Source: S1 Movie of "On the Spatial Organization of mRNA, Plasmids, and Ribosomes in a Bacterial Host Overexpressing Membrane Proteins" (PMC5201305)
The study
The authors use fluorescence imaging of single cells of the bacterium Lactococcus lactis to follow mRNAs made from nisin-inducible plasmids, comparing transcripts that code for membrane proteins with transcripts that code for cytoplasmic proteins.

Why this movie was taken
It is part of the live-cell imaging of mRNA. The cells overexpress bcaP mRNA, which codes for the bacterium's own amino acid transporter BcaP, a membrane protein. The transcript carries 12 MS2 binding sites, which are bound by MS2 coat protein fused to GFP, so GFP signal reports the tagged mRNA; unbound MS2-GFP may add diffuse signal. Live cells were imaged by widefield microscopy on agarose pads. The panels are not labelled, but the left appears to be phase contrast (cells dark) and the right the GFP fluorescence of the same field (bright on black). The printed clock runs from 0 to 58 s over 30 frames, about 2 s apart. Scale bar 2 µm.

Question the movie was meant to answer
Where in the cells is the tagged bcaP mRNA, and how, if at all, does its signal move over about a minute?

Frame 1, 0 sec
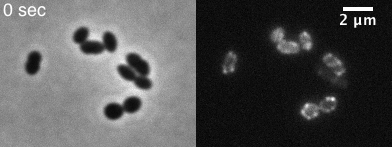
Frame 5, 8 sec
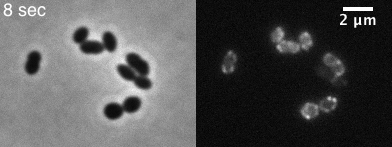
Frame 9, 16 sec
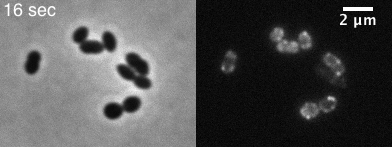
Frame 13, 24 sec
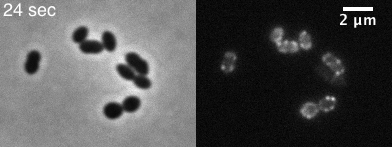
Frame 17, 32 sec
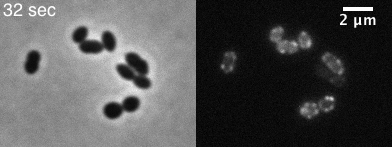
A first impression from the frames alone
Two bcaP mRNA foci stay paired for a minute, repeatedly closing up and parting without lastingly merging or leaving. Seen: two MS2-GFP foci about 0.3 to 0.4 µm apart are resolved at 0-12, 24-26, 40-46 s and partly at 32 s. They run into a short band near 16-22, 28-30, 34-38 and 48 s, always on the same stretch of edge. The outer focus is brighter at 0-4 s, and the two are similar afterwards. Inference: two independent mRNAs diffusing on a membrane should drift apart, and sticky condensates should fuse. A lasting pair suggests a shared anchor or corral, such as one polysome cluster, neighbouring plasmid clusters with nascent transcripts, or two translocon patches. The spacing is near the resolution limit and the cell may be tipping, so some of the closing could be projection.

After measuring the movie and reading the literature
Two slow mRNA spots stay neighbours
In one bacterium two bright mRNA spots on the cell edge stay about 0.3 micrometres apart for a minute while the gap really widens and narrows, but slow separate spots in a cell that is itself shifting can explain this, and a link between them is not shown.

The first reader picked two bcaP mRNA foci on one Lactococcus cell that stay together for 58 s while closing and parting, and proposed a shared anchor. The tests that would settle an anchor, 3D imaging, a second colour for ribosomes, translocons or plasmids, and many pairs, cannot be run on these files.

The observation holds for this one pair. Two spots fit better than one in 30 of 30 frames, so they never merge; separation runs between 0.40 and 0.21 µm at the times given. Simulated fixed spots vary by 8 nm, these by 38 nm after detrending. The cell's outline shortens by 10%, so part of the slow narrowing may be tipping.

The anchor is neither shown nor excluded. Three results favour it. The separation grows less than for free independent walkers (P about 0.03 at 8 and 16 s lags, but 0.12-0.13 for the 32 s lag and overall spread). The pair's slow motion is partly shared: relative motion is 0.43 of the sum at 16 s, lower than in all 10 other near pairs. And my first argument, that each focus is separately confined, fails, because the detrending itself makes a plateau. Against it: 2 s steps are independent; referring to the cell's own centroid raises the ratio to 0.57, so some of the sharing is the cell moving; along the pair axis independent walkers give a ratio as low as observed in 8% of runs; the position correlation of 0.41 is reached by chance in 5-10%; and the pair was chosen for staying together. Shared motion repeats in 0 of 10 near pairs, and no other fast bcaP movie exists.

Lasting neighbours as such are common: 10 pairs here, 3 each in PS1Δ9 and SUT1, where foci are static, and none in codY. 13 of 19 long bcaP tracks spread more slowly than free diffusion would.

The paper already states that many bcaP foci in this movie are slow-moving, membrane-associated clusters. Its plasmids lie in the nucleoid apart from this mRNA, against a plasmid anchor, and its mRNA half-life of 6.2 min makes one minute ordinary. Restricted mRNA motion near the membrane is known in B. subtilis.

Most likely these are two slow neighbouring clusters in a shifting cell (about 65%); a shared scaffold gets about 15%. Seen: pairing and real changes of gap. Untested: any cause.

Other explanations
(1) Shared membrane domain, polysome or translocon patch holding the pair: about 15%. For: bounded separation and low ratio, unmatched among 10 near pairs. Against: independent 2 s steps, weaker after own-cell reference, not repeated. (2) Plasmid clusters with nascent transcripts: about 2%. Plasmids lie in the nucleoid apart from bcaP mRNA (Fig 4, S4 Fig); 3' UTR tags label only complete mRNA. (3) Tipping/projection as the only cause: about 5%; likely contributes to slow narrowing, not to 2 s changes. (4) Fixed foci shifted in the fit by an unresolved moving third emitter: about 12%; spacing is near the optical width; no correlation of separation with total amplitude (0.15) but not excluded. (5) Static emitters plus plain noise: rejected, 0.008 vs 0.038 µm. (6) MS2-GFP aggregates: about 1%; assembly-deficient MS2, similar FISH pattern.

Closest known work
Nearest: PMC5201305 (opened), same movie, reports slow membrane-associated bcaP clusters; left as new: only the measured separation and possible shared slow motion of one pair, unproved. PMC8637298 (opened passages): B. subtilis single-mRNA tracking, constrained motion near membrane and poles, slowest class about 0.003 µm²/s attributed to polysomes; single molecules, no pairs, tenfold faster. PMC4874777 (opened passages): E. coli inner-membrane-protein mRNAs enriched at the membrane, no pair dynamics. PMC8546579 (opened passages): polyribosome-dependent RNase E puncta on the inner membrane, a different molecule. PMC8545136: abstract only, from search.

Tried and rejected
Static emitters plus noise. Plateau of detrended MSD as proof that each focus is confined: withdrawn, detrending creates it. Outline length as cause of fast changes. Brightness as cause of closing. Detrended position correlation 0.41 as proof of a link: P 0.05-0.10 for independent confined walkers; a circular-shift null gave SD 0.147 and would look more significant. Free walkers staying within 0.18-0.42 µm all minute: 9% at the 2 s rate; 47% at the slower 16 s rate, which is circular because it is taken from the separation itself. Plasmid anchor.

